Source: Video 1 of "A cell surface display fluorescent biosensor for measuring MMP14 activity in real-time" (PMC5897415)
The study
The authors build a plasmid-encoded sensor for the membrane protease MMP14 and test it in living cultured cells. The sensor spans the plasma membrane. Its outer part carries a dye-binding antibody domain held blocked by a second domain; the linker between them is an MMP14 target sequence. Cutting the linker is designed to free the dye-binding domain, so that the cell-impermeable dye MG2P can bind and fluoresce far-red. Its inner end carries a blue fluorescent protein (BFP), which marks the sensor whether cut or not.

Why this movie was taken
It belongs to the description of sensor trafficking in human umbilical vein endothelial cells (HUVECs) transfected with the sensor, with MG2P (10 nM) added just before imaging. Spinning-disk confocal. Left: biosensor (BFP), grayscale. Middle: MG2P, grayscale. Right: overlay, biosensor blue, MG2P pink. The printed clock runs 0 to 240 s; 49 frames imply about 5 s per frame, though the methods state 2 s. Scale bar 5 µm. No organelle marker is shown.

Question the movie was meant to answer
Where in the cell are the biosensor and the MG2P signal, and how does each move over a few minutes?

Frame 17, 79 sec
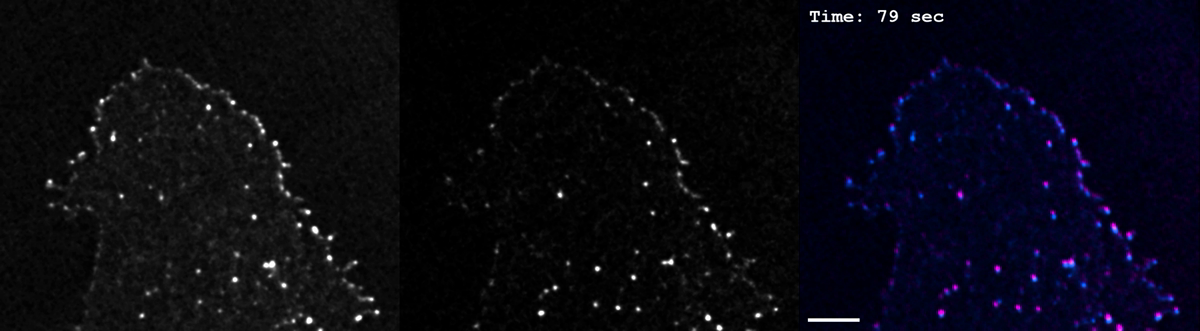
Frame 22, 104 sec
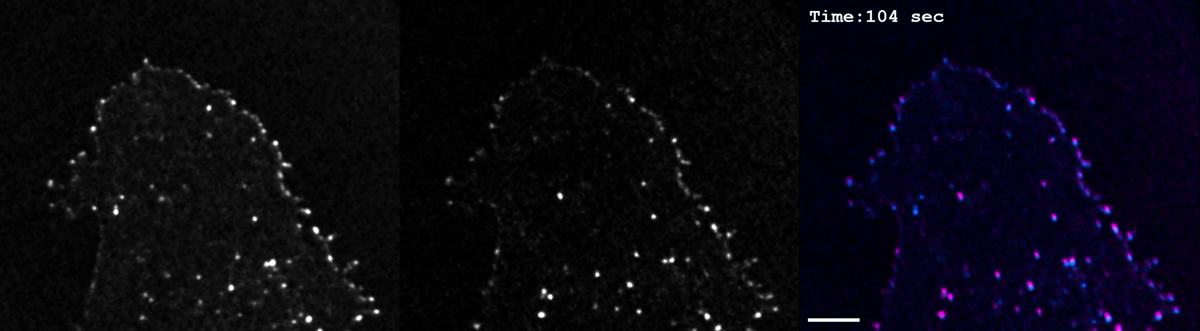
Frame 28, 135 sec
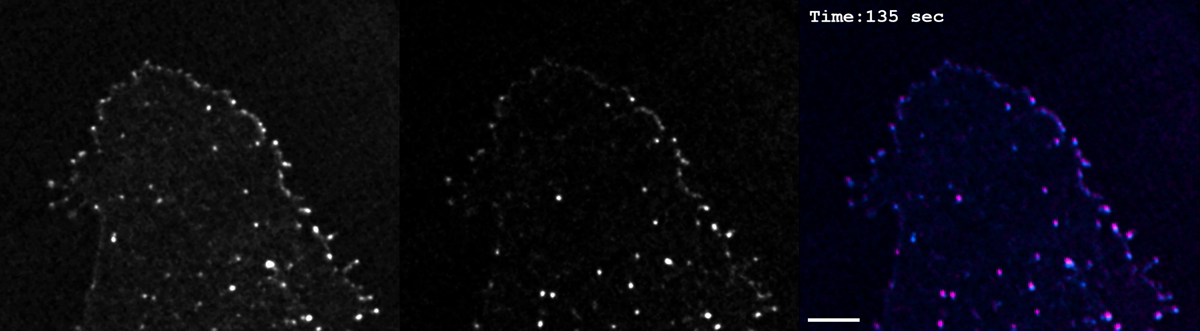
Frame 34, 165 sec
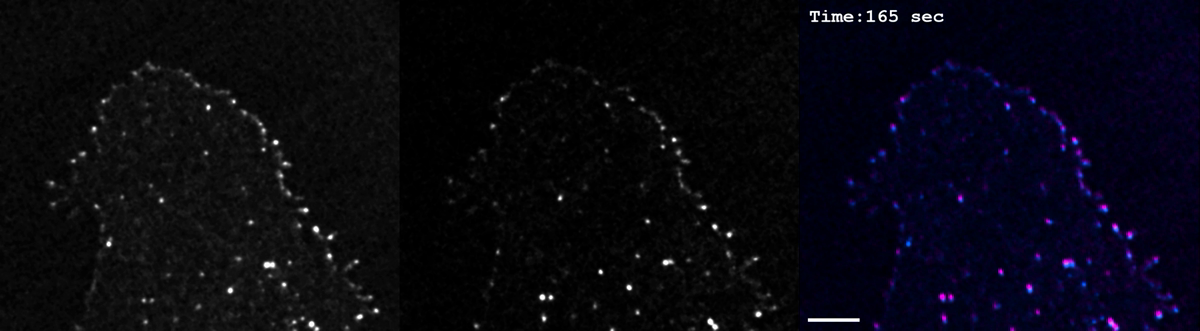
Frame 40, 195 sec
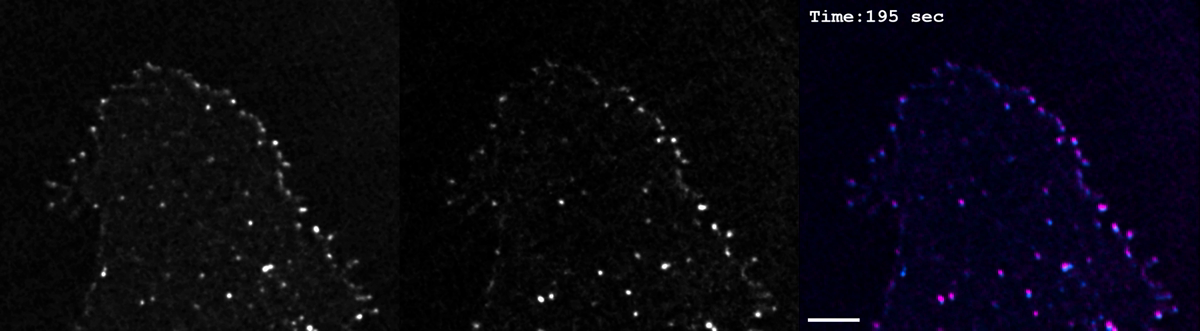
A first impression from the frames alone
Long-range sensor carrier with almost no bound dye, although it starts beside a dye-positive margin. Seen: a bright BFP punctum waits behind the leading margin, departs after about 60 s, runs, pauses from about 119 s, restarts after 180 s and exits by 235 s. No clear MG2P appears at the usual channel offset, even when it passes within about 1 µm of an MG2P-rich side-margin spot. Known: MG2P cannot cross membranes, so freshly internalised membrane or fluid should bring some dye if cut sensor is present. Inference: the load may be uncut sensor, sensor taken up before dye was added, or a compartment sealed from the medium. A more unusual option is that the cell sorts intact sensor from cut sensor into different carriers.

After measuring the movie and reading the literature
A dye-free sensor vesicle travels far inward
One bright two-lobed vesicle carrying the protease sensor waits behind the cell's front edge for a minute, then travels about 22 µm along the side of the cell and out of view without detectable dye, although most equally bright sensor spots carry dye.

Untested first: no organelle marker, dye pre-incubation, permeable dye or inhibitor exists for this vesicle, so its identity, the reason it is dark and its motor are inference. What follows rests on one carrier in one cell.

The first reader's description holds up. A bright sensor (BFP) vesicle with a smaller companion lobe sits just inside the leading margin from the first frame. It leaves after 60 s, runs beside the side margin, nearly stops from 119 to 175 s, resumes and exits at frame 47, 22.5 µm away.

It carries no measurable MG2P. After channel correction its dye signal equals empty cytoplasm in every phase, including two stationary ones where exposure lag cannot matter; the same measurement on other bright puncta gives 159 over 11. MG2P/BFP is 0.02, against 0.79 at the margin and 0.41 on the margin nearest its start. It passes within 1 µm of a dye-positive spot without gaining dye.

Being dye-poor is not unique: 6 of 35 other inner tracks are too, against 0 of 51 margin tracks. The distance is unusual: it is the only one of 91 tracks to exceed 7 µm; the six other dye-poor tracks move under 1 µm, and the next-longest mover is dye-positive. Neither of two other time-lapse movies shows such a run, though both are poor places to look.

The reader's puzzle assumes fresh uptake, which is not seen: the vesicle is already loaded in frame 1 and dye was added just before imaging. Uptake before dye is enough. So is a degradative organelle, since dye fluorescence is almost gone at pH 5 and yeast vacuolar proteases destroy such a tag. Against this, the paper finds 78.5% of lysosomal sensor dye-bound. The close alternative is newly made uncut sensor in a carrier turning back: Rab8a vesicles carry sensor without dye, and HUVEC stills show many dye-free internal puncta. Inward travel tips me slightly to the endolysosomal reading (45% against 35%). Autofluorescence is weakened, not excluded: the lobe fades like other puncta (0.69 against 0.72) but less than the diffuse cell signal (0.34). Sorting of intact from cut sensor has no positive evidence.

The paper already reports dye-free sensor vesicles as counts and stills. What remains is one measured long inward run: a single example of a known class, useful as a caution that missing dye does not by itself mean uncut sensor.

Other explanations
(1) Newly made uncut sensor in a secretory carrier that reached the periphery, did not fuse and turned back: about 35%. FOR: imaging 3-4 h after transfection; Rab8a vesicles carry sensor and essentially no dye even with permeable dye; Figs 4c and S4a show many bright dye-free internal sensor puncta in HUVECs, and MCF7 cells without MMP14 have no dye at all. AGAINST: net run is away from the front; no fusion seen; I found no opened paper showing such a return. (2) Recently internalised patch of uncut sensor, no sorting: about 7%; local margin ratio is lower than on the right (0.41 vs 0.62) but about 20 times the carrier's. (3) Blue autofluorescent granule: about 8%. The unsaturated lobe fades to 0.69 of its early value, like other unsaturated long-lived BFP puncta (median 0.72, IQR 0.62-0.93, n=15); but the diffuse cell signal fades more, to about 0.34 (2.31/6.82), so this rival is weakened, not excluded. (4) Active sorting of intact from cut sensor: about 4%; no positive evidence. (5) Misregistration, focus or exposure lag: about 1%; dye is absent in both stationary phases and the same offset recovers it elsewhere.

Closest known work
Nearest: PMC5897415 (source, opened): dye-free sensor in LAMP1 and Rab8a vesicles, same sensor, cells and dye. What is left as new is only one example of such a vesicle making a long inward run, with its dye ratio measured. PMC11244157 (opened at passages): yeast FAP-Ste3 loses vacuolar FAP signal by Pep4-dependent proteolysis; same loss of dye report, other organism and cargo. PMC9355896 (opened at passages): MT1-MMP vesicles on KIF3A/KIF13A, linear and oscillating paths; enzyme, no dye test. PMC7737607 (opened at passages): retrograde endosome transport, including endothelial cells, late endosomes dynein-dependent. PMC6605799 (opened at passages): RAB6 secretion; nothing found on returning carriers. Openings only: PMC9452499, PMC8938454 (lysosome transport), PMC6533059 (FAP-EGFR pH probe).

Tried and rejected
Channel shift: measured offset applied, dye still absent. Exposure lag: excluded by stationary phases. Insensitive measurement: same stack gives a 15-fold signal elsewhere. Dye-poor starting membrane: ratio 0.41 there. First interior/margin mask mixed the classes and was replaced. First tracker lost the carrier at departure, replaced. A check returned no output, rerun. My earlier statement that the lobe fades like the cell was too strong: it fades like other puncta (0.69 vs 0.72), less than the diffuse signal (0.34). MG2P thresholds are not comparable across movies because display ranges differ.

